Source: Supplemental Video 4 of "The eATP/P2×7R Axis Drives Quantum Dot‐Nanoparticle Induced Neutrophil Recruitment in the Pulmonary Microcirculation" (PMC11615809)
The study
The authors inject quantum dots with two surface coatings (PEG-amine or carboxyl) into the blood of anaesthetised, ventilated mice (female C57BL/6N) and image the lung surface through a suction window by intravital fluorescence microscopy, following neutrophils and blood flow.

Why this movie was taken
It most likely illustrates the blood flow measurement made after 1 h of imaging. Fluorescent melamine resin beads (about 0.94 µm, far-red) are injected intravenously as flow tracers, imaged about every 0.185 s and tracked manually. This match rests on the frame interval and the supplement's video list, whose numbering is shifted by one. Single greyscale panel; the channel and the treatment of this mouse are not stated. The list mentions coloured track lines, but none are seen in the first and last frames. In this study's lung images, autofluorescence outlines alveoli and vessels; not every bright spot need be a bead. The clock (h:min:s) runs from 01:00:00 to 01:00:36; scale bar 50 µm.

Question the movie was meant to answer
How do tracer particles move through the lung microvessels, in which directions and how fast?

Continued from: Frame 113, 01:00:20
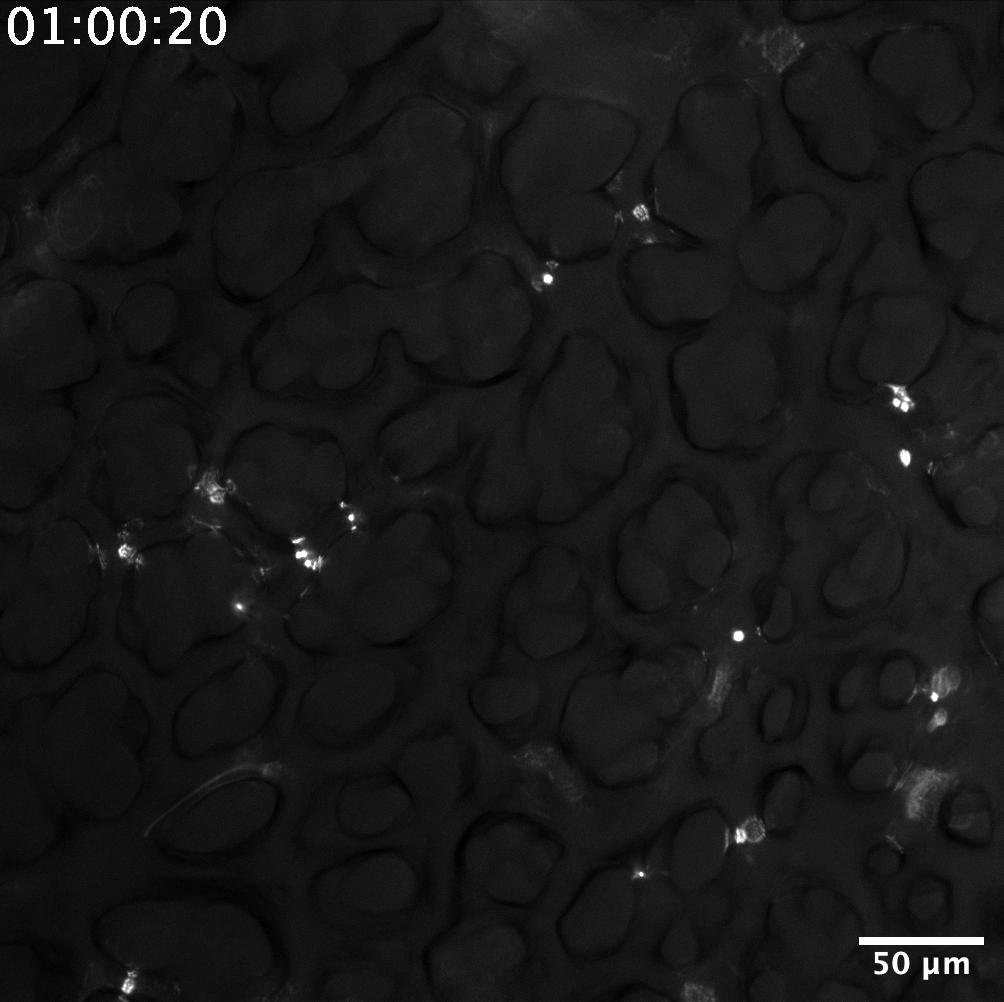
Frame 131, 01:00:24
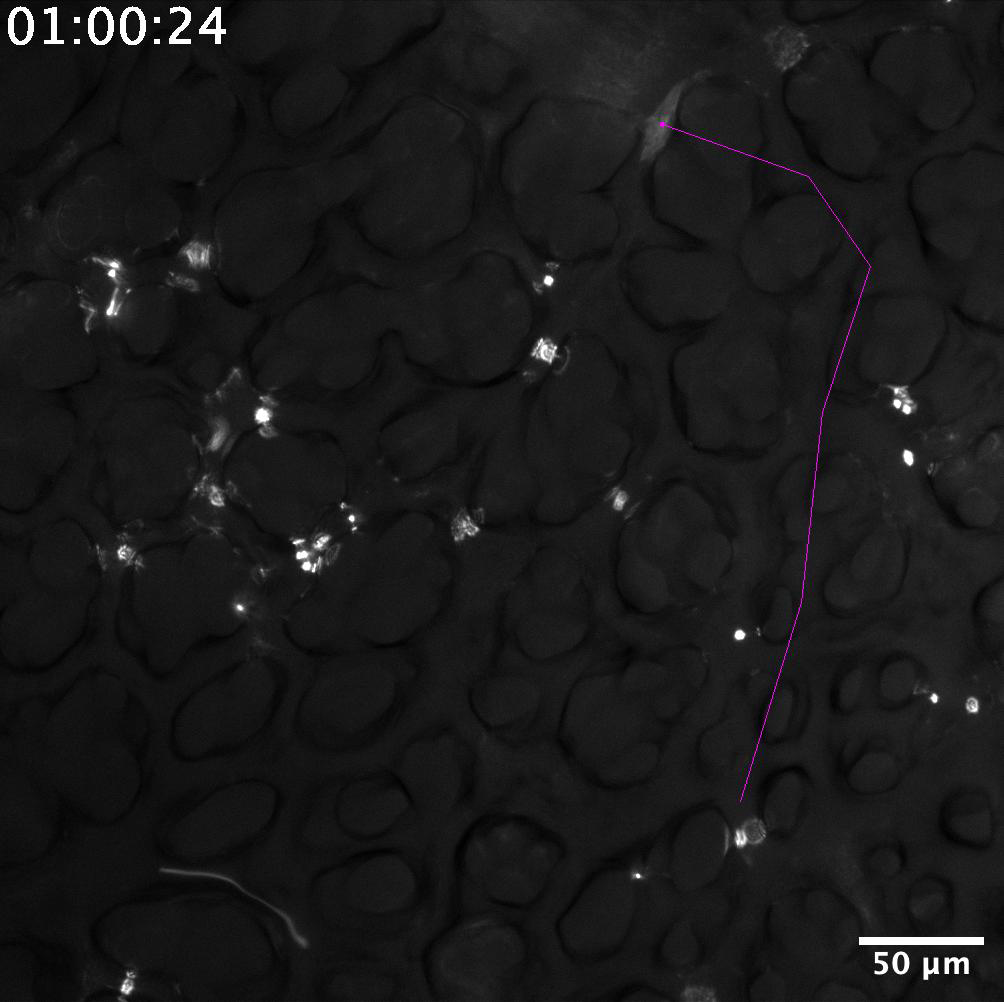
Fast throughput and new arrest now happen side by side in the septal network. One tracked bead runs about 330 µm in five steps along the same corridor as the earlier fast beads and in the same direction, so this preferred route has lasted over 20 s. It starts at roughly 450 µm/s among the small alveoli, slows to about 240 as it turns around an alveolus, then recovers to nearly 340. A second bead zigzags between alveoli at about 100-200 µm/s, then speeds up to about 350 and leaves the field. A third speeds up along an alveolar margin from about 210 to 350 µm/s. A wavy 70 µm streak implies at least 380 µm/s elsewhere.

Near the third bead's starting point, another bead settles at the alveolar edge and stays for over 2 s, turning from lacy to compact without leaving, more evidence that lacy shapes can be defocused beads. Another holds a wall junction for over 1 s, and newcomers gather beside a long-stalled cluster. A persistent narrowing, stalled cell or adhesive patch could cause this local accumulation. Meanwhile, one previously lodged bead releases.

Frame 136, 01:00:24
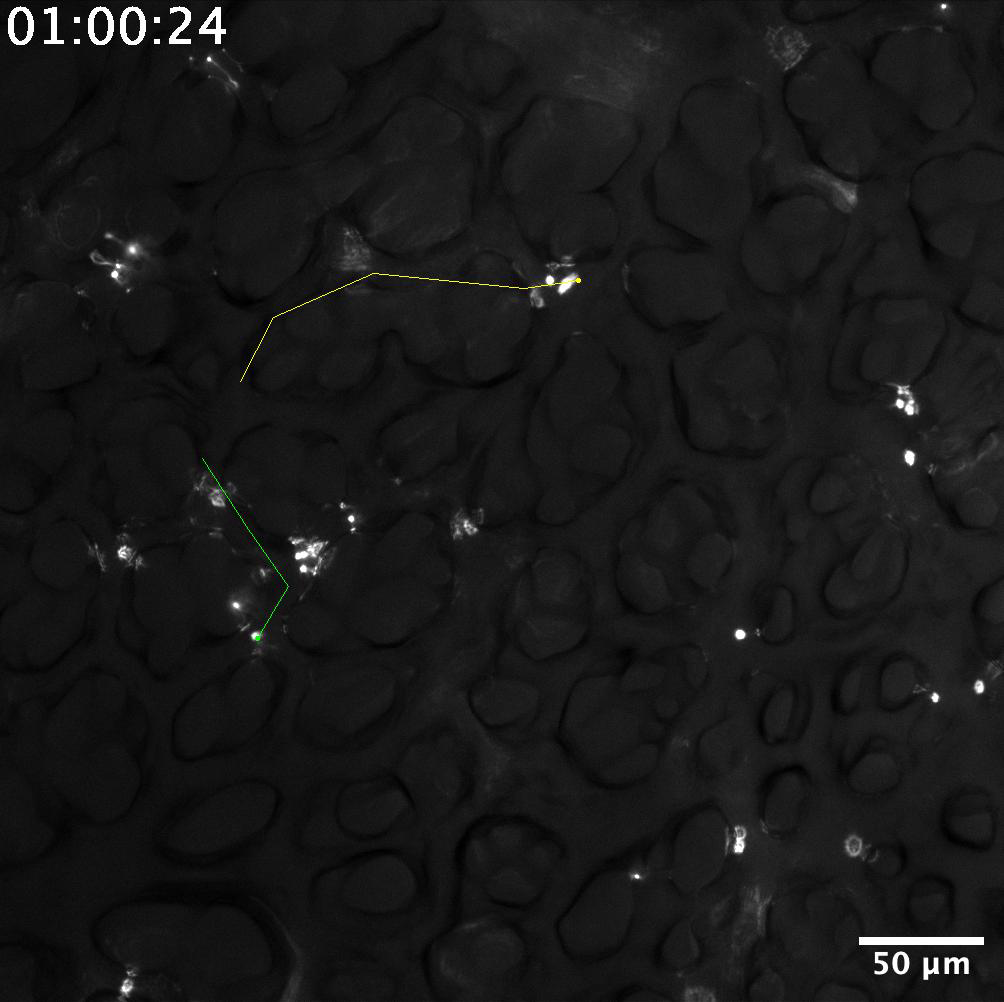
Flow is dividing from one septal neighbourhood into separate drainage paths. Two beads that had been about 35 µm apart run around different alveoli. The first bead speeds up from about 155 to 240 and then 330 µm/s, then slows to about 115. The second, barely moving at first, takes off at about 180 µm/s and slows to about 130 as it turns sharply at a wall junction. A local feeding branch could supply both routes, although no arteriole is identifiable here.

The first bead passes within a few micrometres of one that stays put, so an arrested bead need not block nearby plasma flow, unless the two lie in different vessels or depths. A lacy bead group about 28 µm away dims, shifts and disappears just before the runner arrives.

A further bead apparently runs at 120-160 µm/s, pauses about 0.2 s, then continues, so some arrests are very brief. Such a pause is short enough for a blood cell squeezing through a narrowing ahead: a modelled neutrophil takes about 0.1-0.8 s (PMC3603890).

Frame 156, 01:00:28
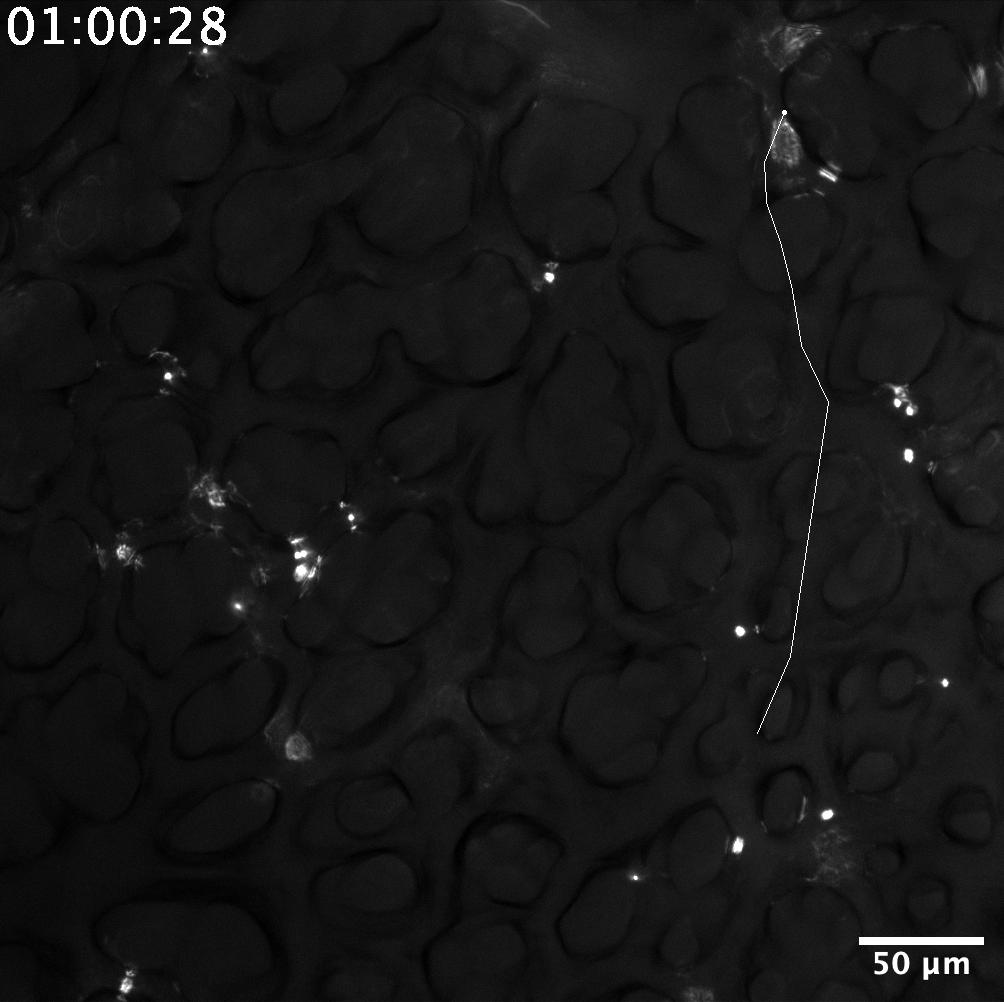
Tracer flow passes in one burst through the septal corridor that earlier fast beads used, again in the same direction, then slows as the path winds on. The newly tracked bead covers about 260 µm in 1.5 s. It starts at roughly 180 µm/s among the small alveoli, jumps to about 550 µm/s for a single step, then settles mostly at 90-180 µm/s, bending between larger alveoli. Reuse by successive beads fits a wide or low-resistance segment feeding narrower branches, although the fast value rests on one 0.185 s link and could join two different beads.

The earlier bead that turned at a wall junction slowed further, from about 130 to 55-90 µm/s, then disappeared, perhaps into a deeper vessel. The arrested bead passed by the other runner never left its site.

A lacy group held its place for over 1 s and then vanished, and a 30 µm streak (at least 160 µm/s) appeared nearby, so it probably released into flow. Another long-lodged bead hopped about 7 µm and stopped again. The large clusters mostly persist.

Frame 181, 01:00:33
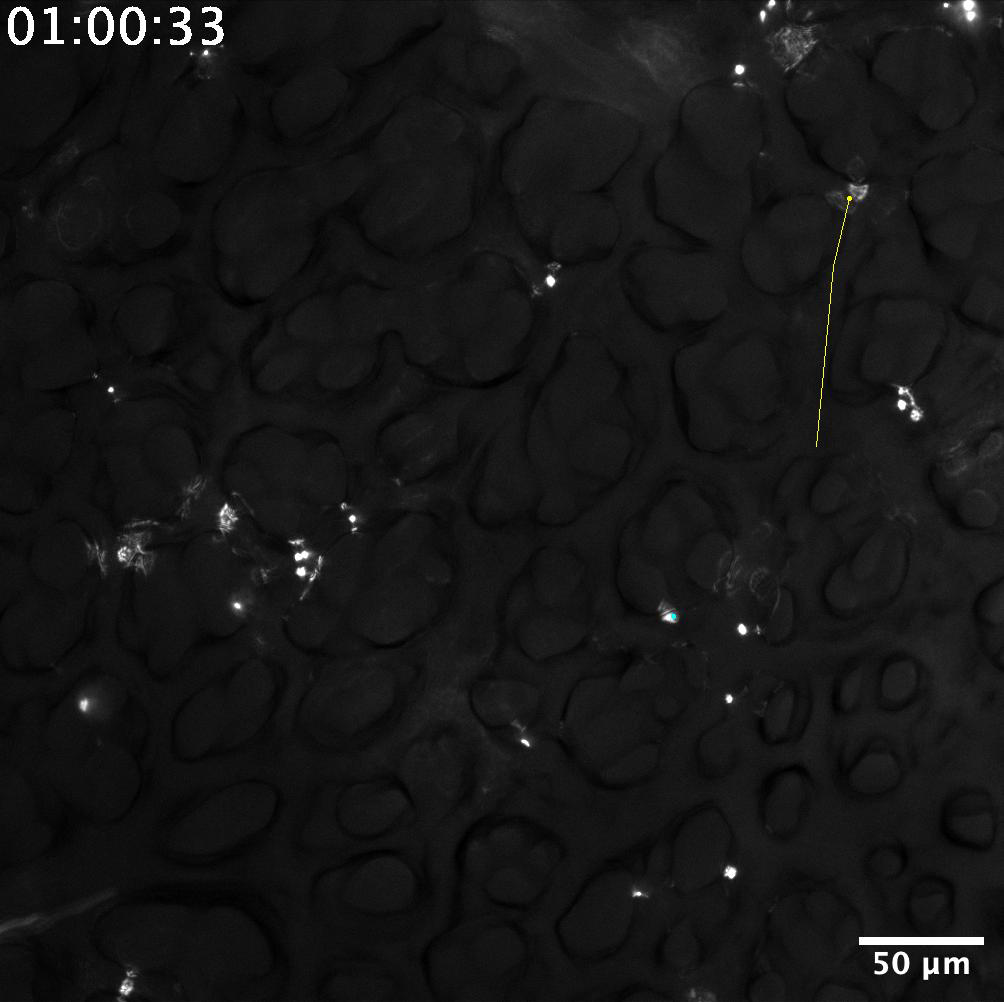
Plasma flow is splitting at two places in the septal network. A bead travels the reused corridor at about 390 µm/s, slows to about 150 and turns lacy beside another face of the alveolus its predecessor crossed. This supports a branch where a fast segment divides.

Elsewhere, a lodged bead probably released: a tracked bead starts within about 6 µm of its site and runs along the wall at an uneven 60-130 µm/s. Another bead soon lodges about 23 µm away and stays for over 3 s. Yet a further tracked bead leaves from beside it the opposite way, at about 200 µm/s, slowing to 40-60 and then speeding up to about 360, so that segment is not fully blocked. A fourth bead crosses between alveoli at about 220-255 µm/s and turns nearly a right angle. Nearby, a bead group creeps at about 24 µm/s.

A faint 125 µm streak around a large alveolus implies at least 670 µm/s if one bead made it, and more if the exposure was shorter than the frame interval. A long-arrested bead has gone, while another creeps 11 µm and most clusters hold.

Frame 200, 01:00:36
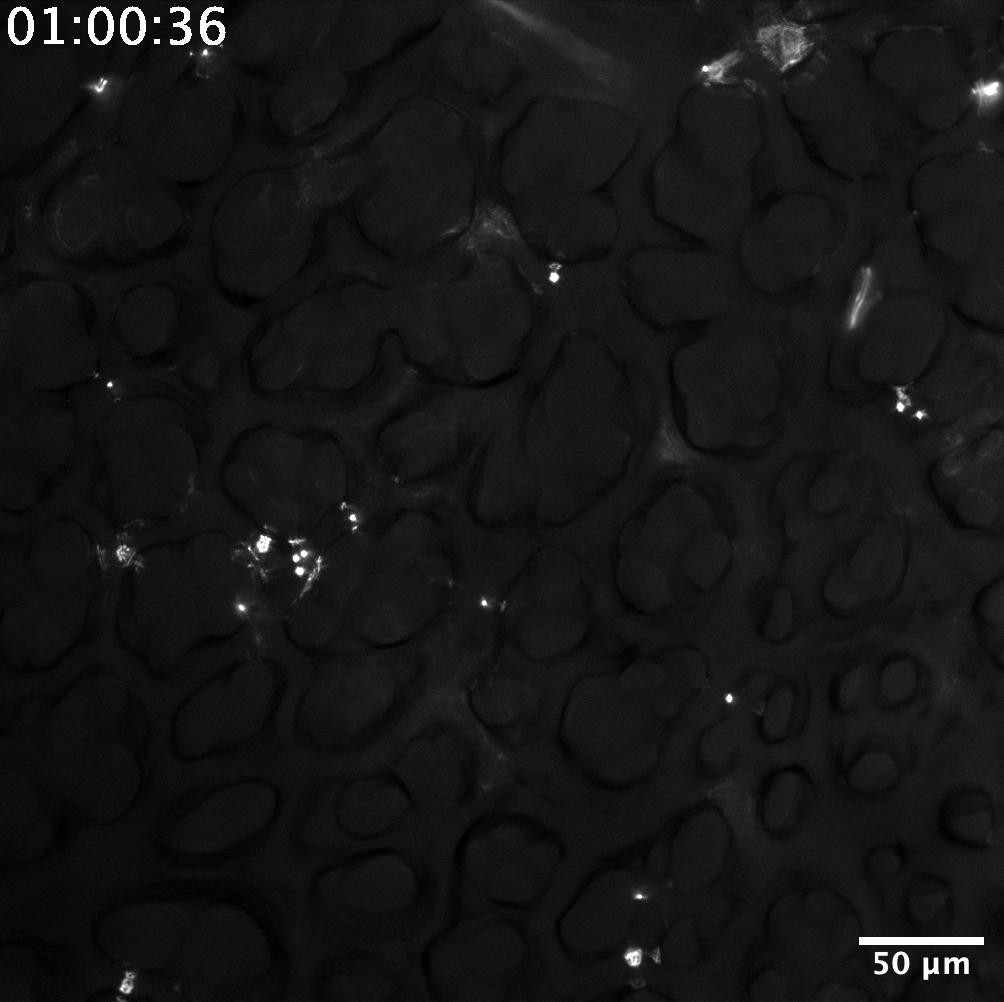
Release, braking and fast passage still coexist as the recording ends, so plasma flow has not settled into one pattern. The bead in the reused corridor turns and leaves it at about 390 µm/s, toward a broad, blurred channel that is probably a larger or deeper vessel. A newly tracked bead that emerged near a long-lodged one covers about 100 µm, speeding up from roughly 160 to 245 µm/s, then slowing to 145 as it turns between alveoli. Its lodged neighbour, held for about 20 s while creeping only some 9 µm, is gone by the last second, soon after another signal arrives beside it. Even long arrests are therefore reversible. Another bead appears to creep about 60 µm along the septa, slowing from about 40 to 25 µm/s; it pauses for about 1 s, then moves on.

A lacy bead group advances about 19 µm, then stops beside the long-stalled cluster and stays for about 2 s. This renewed accumulation fits a persistent narrowing, stalled cell or adhesive patch.

Successive defocused signals appear around one septal junction, probably beads using a deeper vessel. A broad 25 µm streak lies in the reused corridor, so that route remains perfused, and several clusters hold.

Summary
Blood crosses the alveolar walls through short, interconnected capillary segments, so neighbouring paths can carry very different flow. From 01:00:00, some beads race along septal corridors while others creep or stay arrested. One corridor persists as a preferred route: eight of about 20 tracked beads use it between 01:00:00 and 01:00:33, all in the same direction. They then part into at least two exits. Even there flow is uneven, with near halts at 01:00:01 and 01:00:12. At 01:00:05, several beads start moving within a few frames of each other. From 01:00:09 to 01:00:16, a bead cluster loosens and its members spread along different segments, the brightest at about 16 and then 40 µm/s. Around 01:00:24, fast runs of up to 450 µm/s pass close to newly and long-arrested beads, and two beads that had been near each other take separate routes. At 01:00:36, release, braking and passage still coexist. Several bright clusters hold their sites throughout, while beads lodged for 10-20 s elsewhere release. Narrow segments, stalled blood cells or adhesion probably cause the arrests; the vessel wall and blood cells are unlabelled, so the cause stays open.

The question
Partly answered. Beads mostly follow the septa around alveoli, turn sharply at junctions and sometimes cross alveolar faces. There is no single direction: neighbouring territories carry beads oppositely, although the main corridor keeps one direction. Single tracked steps mostly lie at about 60-360 µm/s (median about 165), with one link near 550. Other beads creep at about 8-40 µm/s or arrest. Manual tracks probably miss the fastest flow: a faint 125 µm streak implies at least 670 µm/s if one bead made it, and about 2.5 mm/s if the exposure was the 50 ms used in a related lung study (PMC12594175). The coloured tracks, as at 01:00:24, support this best. Speeds are minimum in-plane values, and fast links may join different beads. Several corridor beads head toward a broad, blurred channel, but a bead near it moves the other way, so arterioles and venules cannot be told apart. The coating's effect cannot be judged.

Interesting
1. Several "arrested" beads drift very slowly. One over an alveolus moves about 4 µm in 22 s and then stops, one creeps about 9 µm in 20 s before release, and another about 5 µm in 24 s before turning and moving about 8 µm more. A bright point near the first stays within 1 µm, so this is not drift of the whole tissue. Slow leukocytes may carry these beads. Low confidence; creep along the wall or local tissue deformation are alternatives. Test by co-imaging Ly6G-labelled neutrophils.

2. Some sites keep or regain beads, such as the long-stalled cluster that newcomers join at 01:00:24 and 01:00:36. This suggests persistent local traps. Accumulation: fairly sure; cause: unknown. Elsewhere, neutrophils held in lung capillaries obstruct flow and leave 1 µm beads static, and depleting neutrophils lowers bead retention (PMC12077900). Test by labelling endothelium, neutrophils and platelets, and by depleting neutrophils.

3. The tissue cycles about every 0.37 s, roughly 160 per minute, probably the ventilator (150 per minute in the related study, PMC12594175). Sampling falls on nearly opposite phases in alternate frames, so partitions in alveoli come and go from frame to frame. Tracked bead steps show no clear speed difference between phases, and the restart at 01:00:05 is not tied to this rhythm. Cycle: fairly sure, though the true rate could be aliased; its effect on flow: unresolved. Test by imaging faster, recording airway pressure and pausing ventilation.

